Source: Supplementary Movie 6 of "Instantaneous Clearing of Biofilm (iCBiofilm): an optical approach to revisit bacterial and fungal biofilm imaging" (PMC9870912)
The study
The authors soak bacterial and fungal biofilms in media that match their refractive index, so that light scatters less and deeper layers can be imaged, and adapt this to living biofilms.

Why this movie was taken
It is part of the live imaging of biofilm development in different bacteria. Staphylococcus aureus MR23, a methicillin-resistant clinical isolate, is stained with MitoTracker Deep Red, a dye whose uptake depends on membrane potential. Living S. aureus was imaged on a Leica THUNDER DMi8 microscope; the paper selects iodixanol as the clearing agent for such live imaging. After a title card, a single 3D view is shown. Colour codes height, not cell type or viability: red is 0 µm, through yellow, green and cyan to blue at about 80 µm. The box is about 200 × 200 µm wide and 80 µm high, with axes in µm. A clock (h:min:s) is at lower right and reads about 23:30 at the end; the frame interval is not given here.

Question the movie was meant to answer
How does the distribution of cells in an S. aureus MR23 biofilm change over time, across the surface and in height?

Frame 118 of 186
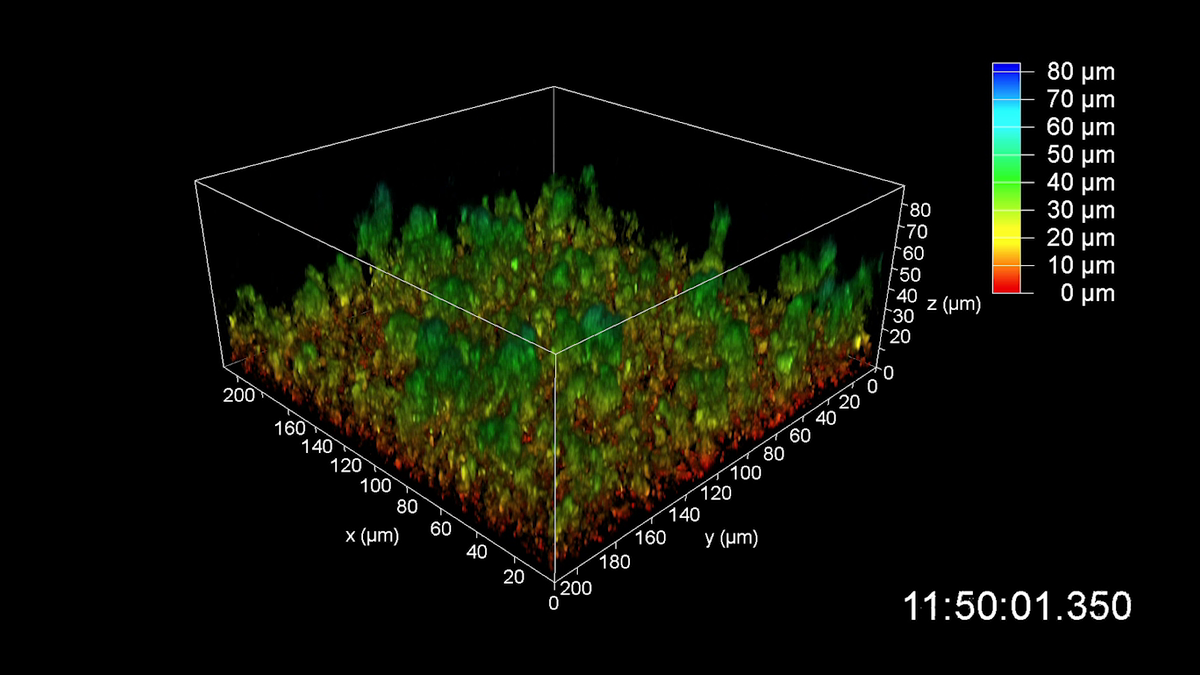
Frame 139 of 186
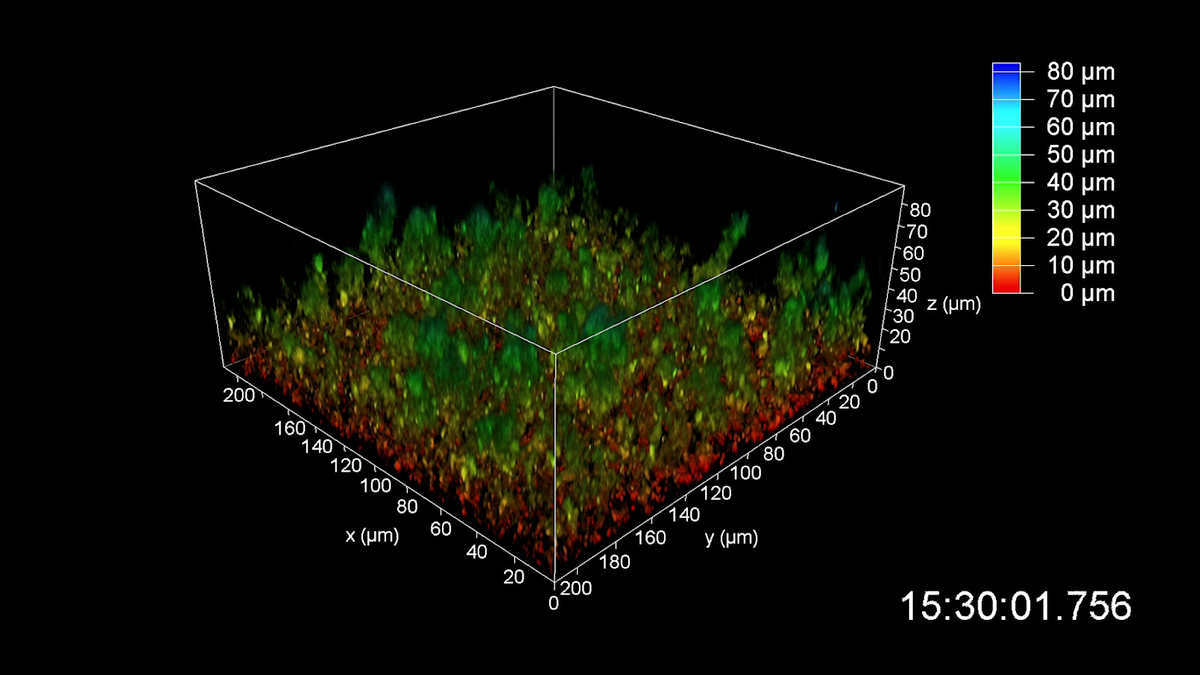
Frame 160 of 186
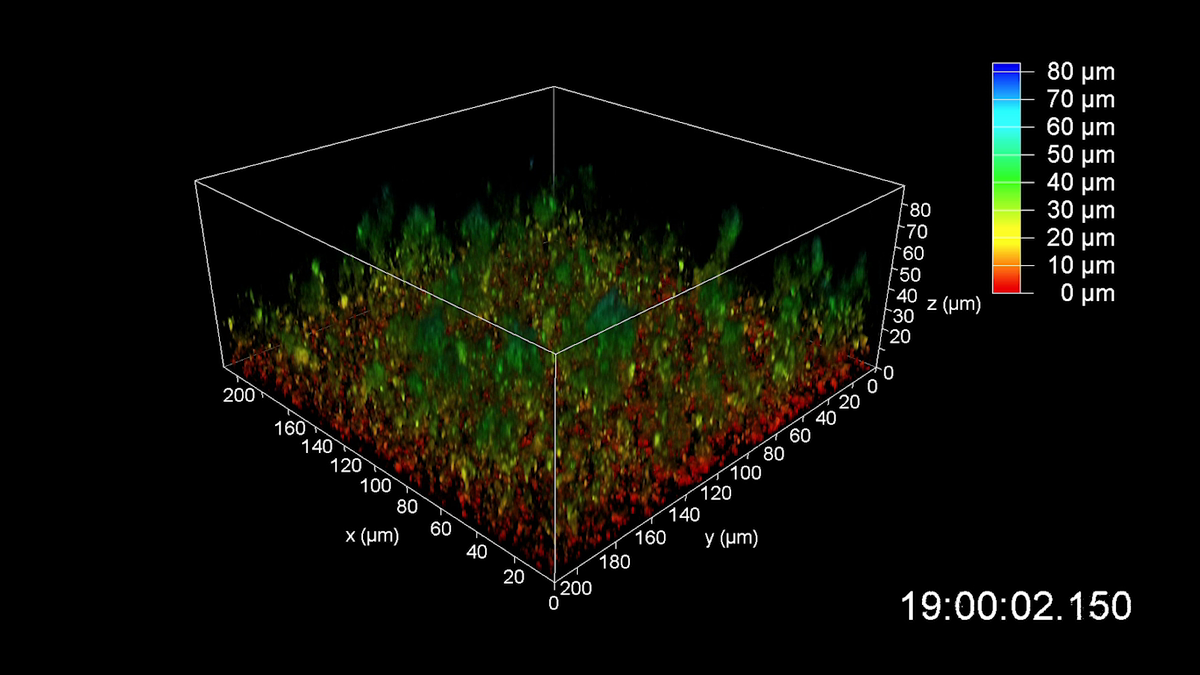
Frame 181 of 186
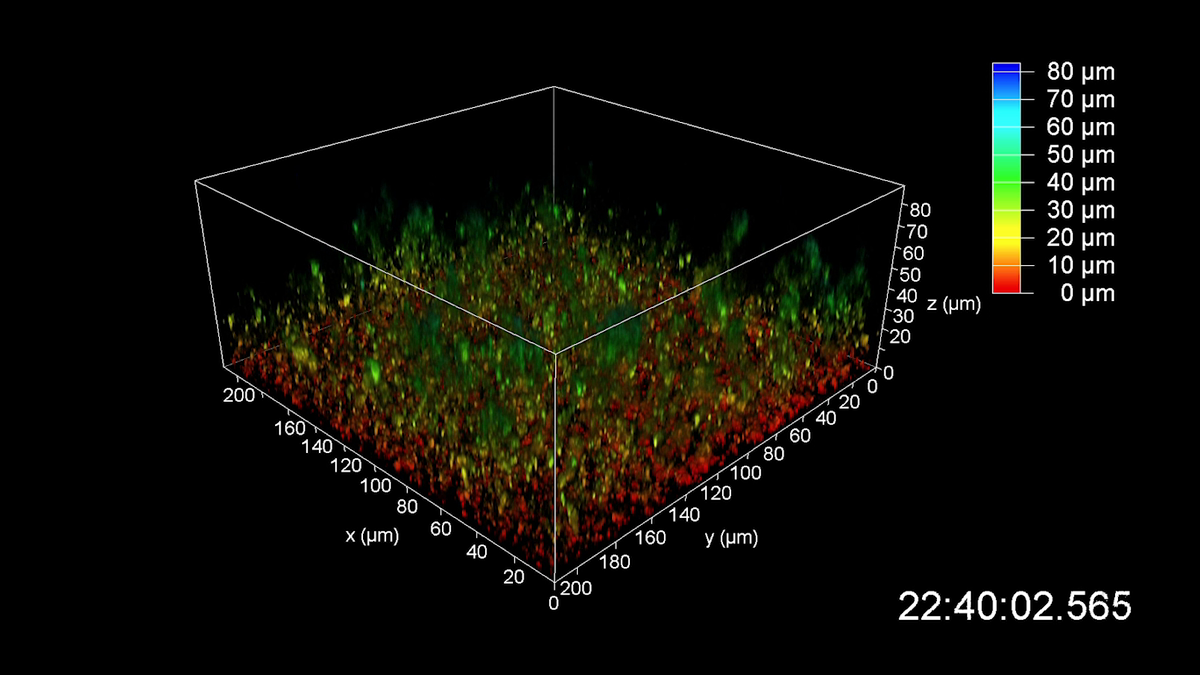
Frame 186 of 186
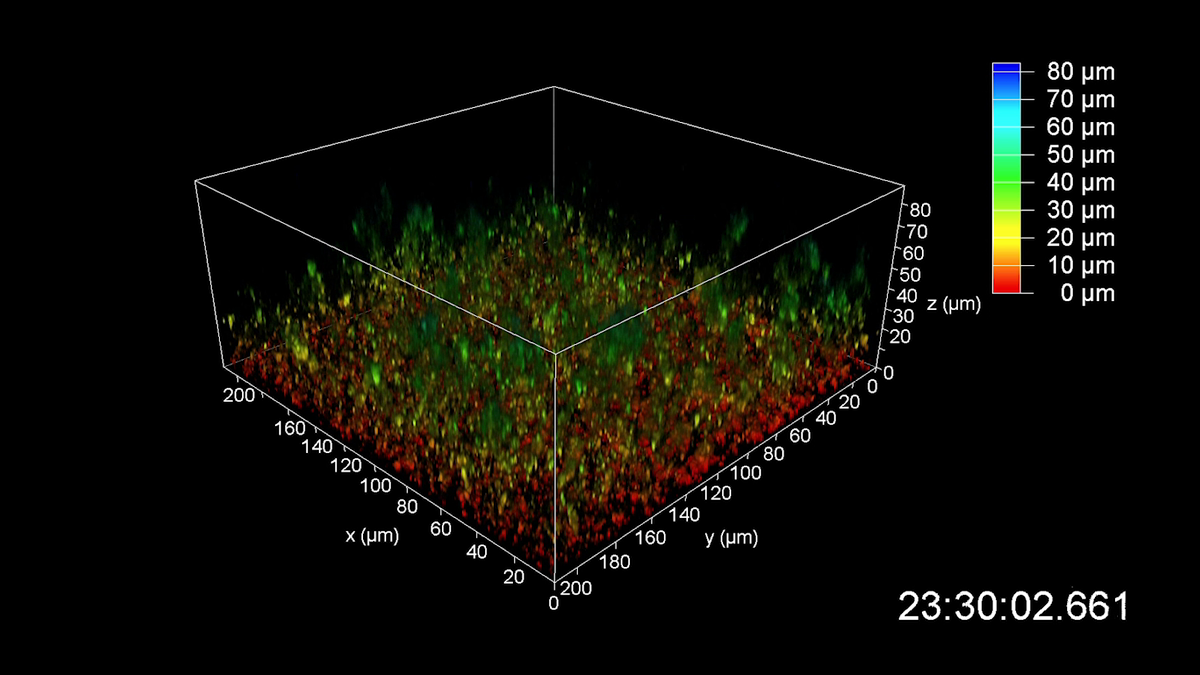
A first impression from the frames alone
A slender spire appears in one interval, leans for hours, partly straightens, and never breaks away. Seen: the spire is absent at 9:20 and about 15 µm tall at 9:30. It leans to almost 30° by 13:50, eases to about 20° by 19:00, then shifts out slightly by 20:30 while anchored. Established: cocci have no motor to bend a column. Inference: it is a matrix-held strand that was caught or swung upright and is moved by weak fluid motion. Slow lean with partial recovery would suit a viscoelastic tether, but this is one structure and the later movements are only 2–4 µm.

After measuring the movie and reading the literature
A landed clump of staphylococci slowly leans over
In one Staphylococcus aureus biofilm with no imposed flow, a single finger-shaped clump of cells appears standing on a mound within ten minutes, swings about 45 degrees across the view over four to five hours, then wavers and stays attached to the end; what moves it is unknown.

The cause of the lean is untested: flow was not measured, the clump was not seen in flight, and there is one spire in one movie.

Biofilms are usually described as growing upward from attached cells. In this S. aureus MR23 movie one finger-like tower did not. It is absent at 9:20 and complete at 9:30, consecutive time points. Brightness above the mound rises ninefold in that step, while the mound beneath hardly changes. By height colour it spans roughly 33 to 50 µm, too much for ten minutes of growth. Floating clumps occur in other frames, and a detector finds nine other abrupt, lasting patches, including a larger tower at 5:50. The authors themselves report aggregated cells accumulating above this biofilm. The simplest reading is that an elongated clump stuck end-on.

The lean is real and larger than first described. The spire starts 14 degrees to the left, is upright within about an hour, and reaches 29 degrees to the right by about 13:50. It then wavers: 31, 23, then 29 degrees, and stays anchored while dimming. The 'partial straightening' is one of several reversals, not a single recoil. While the spire's centroid moves 33 px, none of three neighbouring towers moves more than 2.5 px, so drift is excluded. Supplementary Fig. 6 shows the spire from the opposite side, upright at 10:00 and leaning at 15:00 and 20:00.

The neighbours do not settle what moves it. By a weak shape measure, the left tower's axis turns in the same sense, with a step close in time to one of the spire's, which would suit a shared push; the right tower turns the opposite way, which speaks against a uniform one. No flow was imposed, but convection or an eddy is not excluded. The spire's base moves with its tip, so I narrowly favour slow yielding at the junction and upper mound. A viscoelastic tether is possible, but without a known load neither creep nor recovery is demonstrated, and nothing identifies the matrix that holds it.

Leaning pillars are known in B. subtilis under flow, and aggregates seed tall structures in P. aeruginosa. I found no report of a staphylococcal pillar followed through swing and reversal without imposed flow, in a search limited to abstracts and selected passages. The two other bacterial movies opened are too coarse to test it.

Overall: a confirmed single example. The arrival fits what the paper states; the tilt is shown in its supplement without comment; the mechanical interpretation is only partly supported.

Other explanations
1. Weak fluid motion acting on a viscoelastic tether (first reader), about 30% as main driver. For: drifting particles; repeated reversals; a thin pillar should be softer than wide mounds; the left tower's axis turns the same way, with a step in frames 110-114 like the spire's. Against: the right tower turns the opposite way, so a single uniform push does not fit; no flow was imposed. An eddy or weak convection is not excluded. No load is known, so creep and recovery are untested.
2. A strand already present swung upright from behind or beside the mound, about 15%. For: it starts tilted left and rights itself in about an hour. Against: no loss of brightness in the mound; but its far side is hidden.
3. Growth from the mound, below 3%: about 17 µm in 10 min is far beyond division at 30 C (established knowledge).
4. Growth of the supporting mound or uneven loss of dye, about 20% as contributor. For: field brightness falls from 62.7 to 34.3, and axis changes of blunt neighbours could be of this kind. Against: most of the spire's swing comes early with an intact outline, seen in two views.
5. Stage drift, focus drift or camera change, below 3%: box fixed, neighbours' centroids nearly still while the spire swings.

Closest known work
Nearest opened: PMC11735801 (passages): B. subtilis microcolonies shaped as leaning pillars with streamers, under imposed laminar flow and aligned with it. Same: leaning, anchored pillar; floating material captured. Different: here no imposed flow, 10 min steps, one pillar, and the lean reverses.
PMC4807362 (opened passages): P. aeruginosa aggregates seed vertical protrusions above the lawn; no end-on spire tilting over hours.
PMC9870912 (opened): the source; aggregates accumulate, lean not described.
PMC6637047 (opened passages): S. aureus towers under shear; no tilt in the passages read.
PMC8388712 (opened passages): S. aureus biofilms seeded by aggregates or single cells, compared at 24 h.
PMC9544383, PMC8352988 (abstract openings only): simulated deformation in flow. PMC5974025 (abstract opening only): Acinetobacter clumps settle by gravity and adhere.
Left as new: one staphylococcal pillar followed through swing and reversal without imposed flow.

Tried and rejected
Field drift by tile registration and neighbouring towers: rejected as the cause, although the right tile drifts about 10 px leftwards. A clock gap at the appearance: none. Extrusion from the mound: mound unchanged. A smooth creep-and-recovery curve: several reversals, so no constants fitted. 3D angle from a box camera model: fits to about 7 px, but colour height and ruler disagree, so not used. Claim that neighbours are wholly static: dropped, since the left tower's axis turns the same way and the right one the opposite way. These moment angles are weak (elongation mostly 1.1-2.4) and affected by dimming; the right tower's turn is also visible by eye, the left one's was not separately checked.

